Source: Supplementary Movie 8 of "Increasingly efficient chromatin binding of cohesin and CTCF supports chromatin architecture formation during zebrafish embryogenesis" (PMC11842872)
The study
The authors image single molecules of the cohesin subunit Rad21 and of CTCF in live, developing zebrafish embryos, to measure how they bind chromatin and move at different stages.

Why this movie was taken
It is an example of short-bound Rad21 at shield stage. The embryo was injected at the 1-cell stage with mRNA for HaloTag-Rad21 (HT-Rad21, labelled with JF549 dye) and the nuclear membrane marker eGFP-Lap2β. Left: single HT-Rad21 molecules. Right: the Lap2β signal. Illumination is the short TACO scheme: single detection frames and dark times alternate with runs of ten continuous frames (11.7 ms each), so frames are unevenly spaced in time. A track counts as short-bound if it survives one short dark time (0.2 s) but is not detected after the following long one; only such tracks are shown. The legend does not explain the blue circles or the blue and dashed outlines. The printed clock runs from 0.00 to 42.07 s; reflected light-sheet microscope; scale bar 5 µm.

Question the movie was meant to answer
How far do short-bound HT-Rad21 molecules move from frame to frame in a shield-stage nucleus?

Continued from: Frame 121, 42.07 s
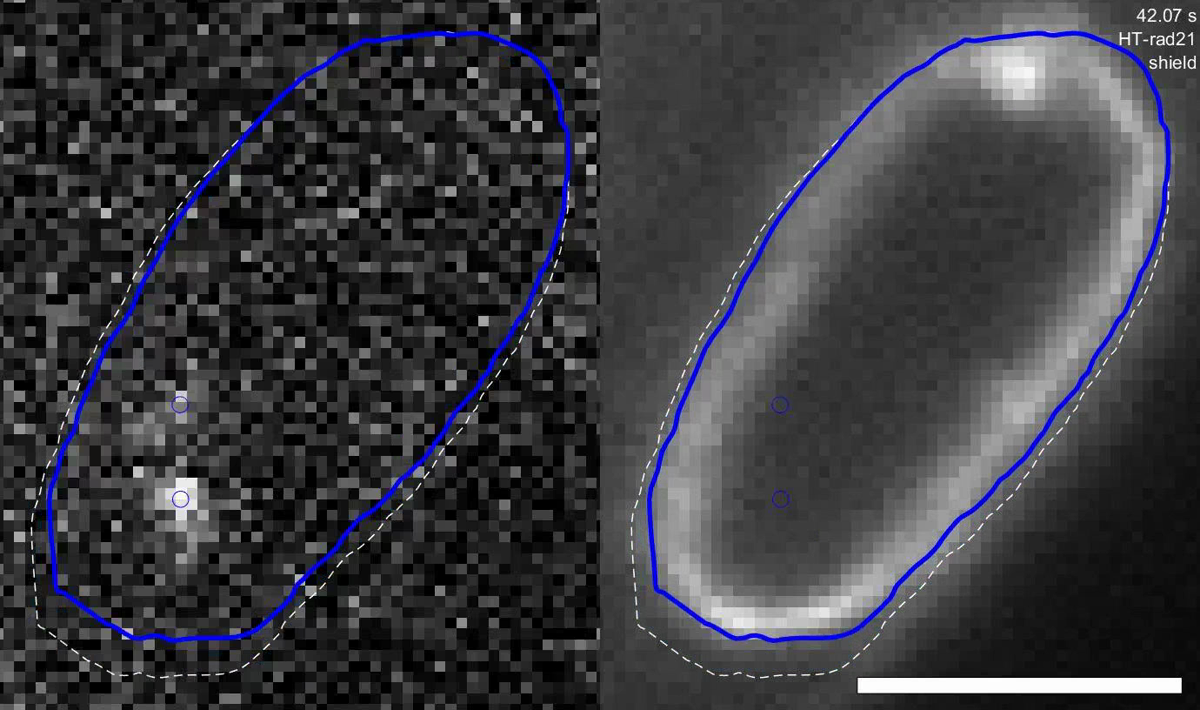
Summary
In other systems cohesin, closed by Rad21, engages chromatin for many minutes (PMC5446243), but also binds transiently, for less than a minute, in a mode linked to the loading complex (PMC4188815). Here the shield-stage nucleus stays enclosed by Lap2β throughout, suggesting interphase. From 0.00 to 0.30 s, many HT-Rad21 spots stay within 0.1–0.2 µm, as expected for molecules riding on jiggling chromatin. Two marked short-bound molecules instead alternate between confined and looser motion, and both are gone by 4.18 s. Several unmarked spots return near their old sites at 4.18 and 8.35 s, so probably stay bound for seconds, and a dim one near the upper right rim persists to at least 17 s. From about 8.6 s, turnover dominates elsewhere: molecules settle, jump and vanish, through release, bleaching or defocus. Detections fall from 18 at 0.00 s to six at 8.35 s, none at 25.34 s and two at 42.07 s; bleaching probably contributes. A third molecule, seen at 37.59 s and marked from 37.79 s, tightens over about 105 ms and is gone after the dark time.

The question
Short-bound HT-Rad21 moved 0.03–0.47 µm per 11.7 ms frame: the median of 27 steps is 0.15 µm, the middle half 0.12–0.24 µm, and 24 are below 0.3 µm. Four bright held spots in the first burst moved only 0.06–0.09 µm (medians), so the selected molecules move about twice as far, though they are often dimmer and less precisely located. At 0.22–0.30 s, the upper molecule first stays within about 0.15 µm, then wanders about 0.5 µm; the lower travels about 1.2 µm before slowing beside the envelope. The third takes two steps near 0.27 µm, then seven of 0.15 µm or less. Their mean squared steps correspond to roughly 0.5–1.3 µm²/s, including localization error, below the 1.5 µm²/s reported for free Rad21 in mouse cells (PMC5446243). In the companion long-bound movie at the same stage, four of six tracks in one burst span only 0.2–0.4 µm but two span about 1 µm; the three here span 0.5–1.3 µm, so the classes overlap.

The movie answers partly. Three tracks cannot give a distribution, and the linking limit may exclude large steps. Two of the three tracks join detections 0.5–0.6 µm apart across the 0.2 s dark time, so whether those molecules were bound throughout is uncertain. Extra HT-Rad21 made from injected mRNA may also lack its partner subunits; in mouse cells even weak overexpression left most Rad21 freely diffusing (PMC5446243).

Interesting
Mobility changes within single tracks: at 0.22–0.30 s one marked molecule loosens while the other slows, and the third tightens after 37.8 s. Rad21 may rebind nearby repeatedly within one "short-bound" event. Confidence is low to moderate; hidden Markov analysis of many tracks, with fixed cells and free HaloTag as controls, would test it.

The dim upper-right-rim spot gives signal in nearly every frame from 0.00 to 17.01 s, and a weak spot lies within about 0.3 µm of it at 25 s once nuclear movement is allowed for. It could be long-bound cohesin near the envelope. Confidence is high that the site persists to 17 s, low in its identity, because a similarly dim, lasting spot lies just outside the opposite rim; an unlabelled embryo would separate Rad21 from autofluorescence.

The nucleus moves as a whole. Its Lap2β rim and bright patches shift about 0.45 µm toward the upper end, about 0.3 µm of it between 21.2 and 25.1 s. The upper rim moves outward as the lower moves inward, so this is displacement and not shortening, even though the drawn outline hardly moves at the upper end. Tissue movement, drift or cell motion in the gastrulating embryo could cause it. Confidence is high in the shift, low in its cause; tracking neighbouring nuclei would test it.

